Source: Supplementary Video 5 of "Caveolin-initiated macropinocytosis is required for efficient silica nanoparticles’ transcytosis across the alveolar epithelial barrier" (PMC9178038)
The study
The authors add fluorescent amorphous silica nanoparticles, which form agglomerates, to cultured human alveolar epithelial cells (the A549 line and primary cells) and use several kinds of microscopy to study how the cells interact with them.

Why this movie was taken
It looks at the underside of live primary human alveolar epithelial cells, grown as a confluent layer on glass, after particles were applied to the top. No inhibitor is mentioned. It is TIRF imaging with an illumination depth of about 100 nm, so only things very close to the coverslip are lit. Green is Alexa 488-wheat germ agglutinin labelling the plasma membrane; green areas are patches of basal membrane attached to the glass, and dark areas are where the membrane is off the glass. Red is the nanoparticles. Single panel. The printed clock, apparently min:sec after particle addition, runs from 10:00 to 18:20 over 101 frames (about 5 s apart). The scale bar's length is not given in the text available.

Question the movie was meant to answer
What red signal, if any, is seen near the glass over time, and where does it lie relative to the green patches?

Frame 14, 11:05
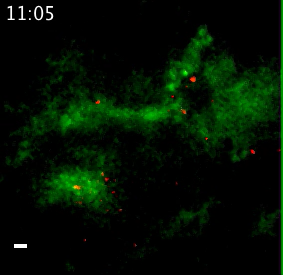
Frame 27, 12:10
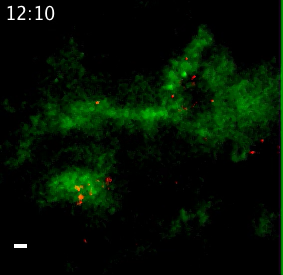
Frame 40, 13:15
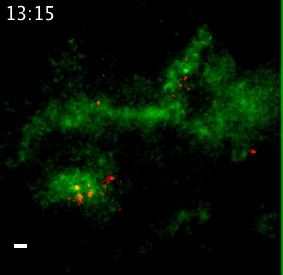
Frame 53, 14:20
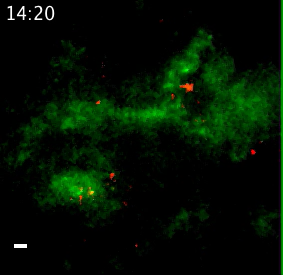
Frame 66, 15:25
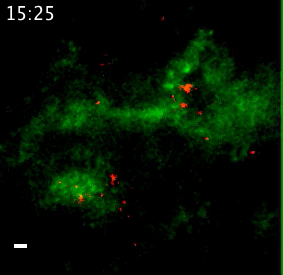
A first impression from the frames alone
Isolated silica switches on and off at fixed positions, so much of the apparent turnover may be immobile particles crossing the visibility limit. The spot between the contacts appears at almost the same place at 10:55, 11:05, 11:50, 12:10, 12:20, 13:20, 13:30 and 15:40, and is absent between. Two spots below the patch behave similarly, one becoming steadier after about 16:20. Returning to the same place after minutes is hard to explain by independent arrivals and easy to explain by a stuck or tethered particle. Several seem visible together, for example at 11:05 and 13:30, which hints at a shared cause such as a small change in focus or illumination depth. This matters because the notes read similar flicker at the pocket rim as possible vesicle cycling.

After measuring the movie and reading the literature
Flickering silica dots mostly return in place
In one movie, six of seven isolated flickering red dots under living lung cells returned to the same spot to within about a tenth of a pixel of net shift, independently of each other, which fits faint stuck particles better than repeated arrivals, but camera noise alone does not fully account for the flicker.

What is missing comes first. Raw frames and particles fixed on bare glass are unavailable, and a noise model with one camera gain failed to explain the flicker fully. The cause is therefore untested; the positions are what is seen.

Cells pass silica from upper to lower side, and this movie watches the underside. The reader saw isolated red dots vanish and return in place. That is real. Three bare-glass dots were detected in 27, 53 and 78 of 101 frames, with one stray detection near each. Of seven isolated flickering sites, five show no detectable growth of displacement between seconds and minutes. Site C grows by 0.10 pixel, about 15 nm, and K clearly moves. So six of seven stay put within 0.10 pixel of net growth, while a nearby adhesion patch shifts about 2.3 pixels. Glass or matrix is a plausible anchor, by inference.

Five sites (A, B, C, E, G) produce 86 apparent 'arrivals' at one threshold. Counting appearances there would overstate turnover. This is shown only for isolated sites in one movie. The three recurrent pocket sites tested do gain displacement with time, so the reader's extension to the pocket rim is not supported.

The suggested shared cause also fails. The dots are visible together as often as chance predicts, and their mean correlation is 0.01.

The flicker has no detectable memory from frame to frame, and relative fluctuation falls as brightness rises. Both suit short 100 ms EMCCD exposures of faint particles. But with one gain and cut, simulated noise gives too little variation at five of five sites; adding independent brightness variation improves the fit without making it exact. A mixture is therefore favoured. Vertical bobbing or dye behaviour could supply the rest. Rim pixels of one steady particle match the flickering sites, those of a second are quieter.

Real changes also occur. Site A is on in 26 of the first 43 frames and 2 of the last 58. C brightens, and K appears only from about frame 38.

The paper's accumulation is not contradicted. Total red rises about 2.8-fold, chiefly in clusters, and dark-area red about 1.8-fold; isolated detections stay near five per frame.

None of three other TIRF movies clearly repeats the rapid flicker, and several dim fixed spots in Movie 7 stay visible; conditions differ, so these are not controls. The paper's Movie S8 legend already describes dipping in and out of the light. The remainder is a useful counting caution.

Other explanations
1. Tethered particles bobbing in the evanescent field: 25-30% as main source, and a candidate for the real part of the mixture. For: extra variation of log SD about 0.6 would be roughly 60 nm of height at 100 nm depth (inference). Against: CV falls with mean. Height is never measured.
2. Shared focus or illumination: rejected for strong effects. A mean correlation below about 0.05 (seven sites) or 0.11 (A-C) would be missed.
3. Repeated independent arrivals at a microscopic docking point: under 5%; no stray detections around A-C.
4. Camera hot pixels: about 5%. Fixed field position and 2 px width fit; A's end, C's brightening and transient spots of similar width do not. Raw data needed.
5. Dye blinking: about 10% as the real brightness part; brightness is not two-level.
6. Codec: grey specks are probably chroma subsampling (inference); adds position scatter, does not create sites.

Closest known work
Nearest: PMC9178038 (opened), the source itself; its S8 legend attributes brief appearances to dipping in the light sheet. Left as new: fixed-point return, independence and the noise test in Movie S5.
PMC4256261 (passages opened): TIRF of virus egress in PK15 cells; particles stay mostly immobile and confined after exocytosis. Same: stuck released cargo. Different: cargo and fast sampling; the passages do not treat flicker at the visibility limit.
PMC4285862 (passages opened): evanescent intensity falls with height, so brightness reports height. Principle only.
PMC5760724 (abstract only): tracking low-signal particles is hard.
PMC3497283 (abstract only): blinking of dots and organic dyes.

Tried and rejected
Shared focus or illumination. Two-level blinking. Noise and clipping alone as full explanation: underfits 5 of 5 sites with one gain, replacing my single-site match. Opposite-pixel correlation: inconclusive, interpolated and saturated. Fano factor alone: clipped at both ends. Extension to the pocket rim: tested and not supported; 3 of 3 recurrent pocket sites I, J and P gain displacement with time (0.09, 0.51, 0.28 px; p 0.024, 0.002, 0.012), though neighbouring agglomerates may contaminate them; one upper-left site does not.

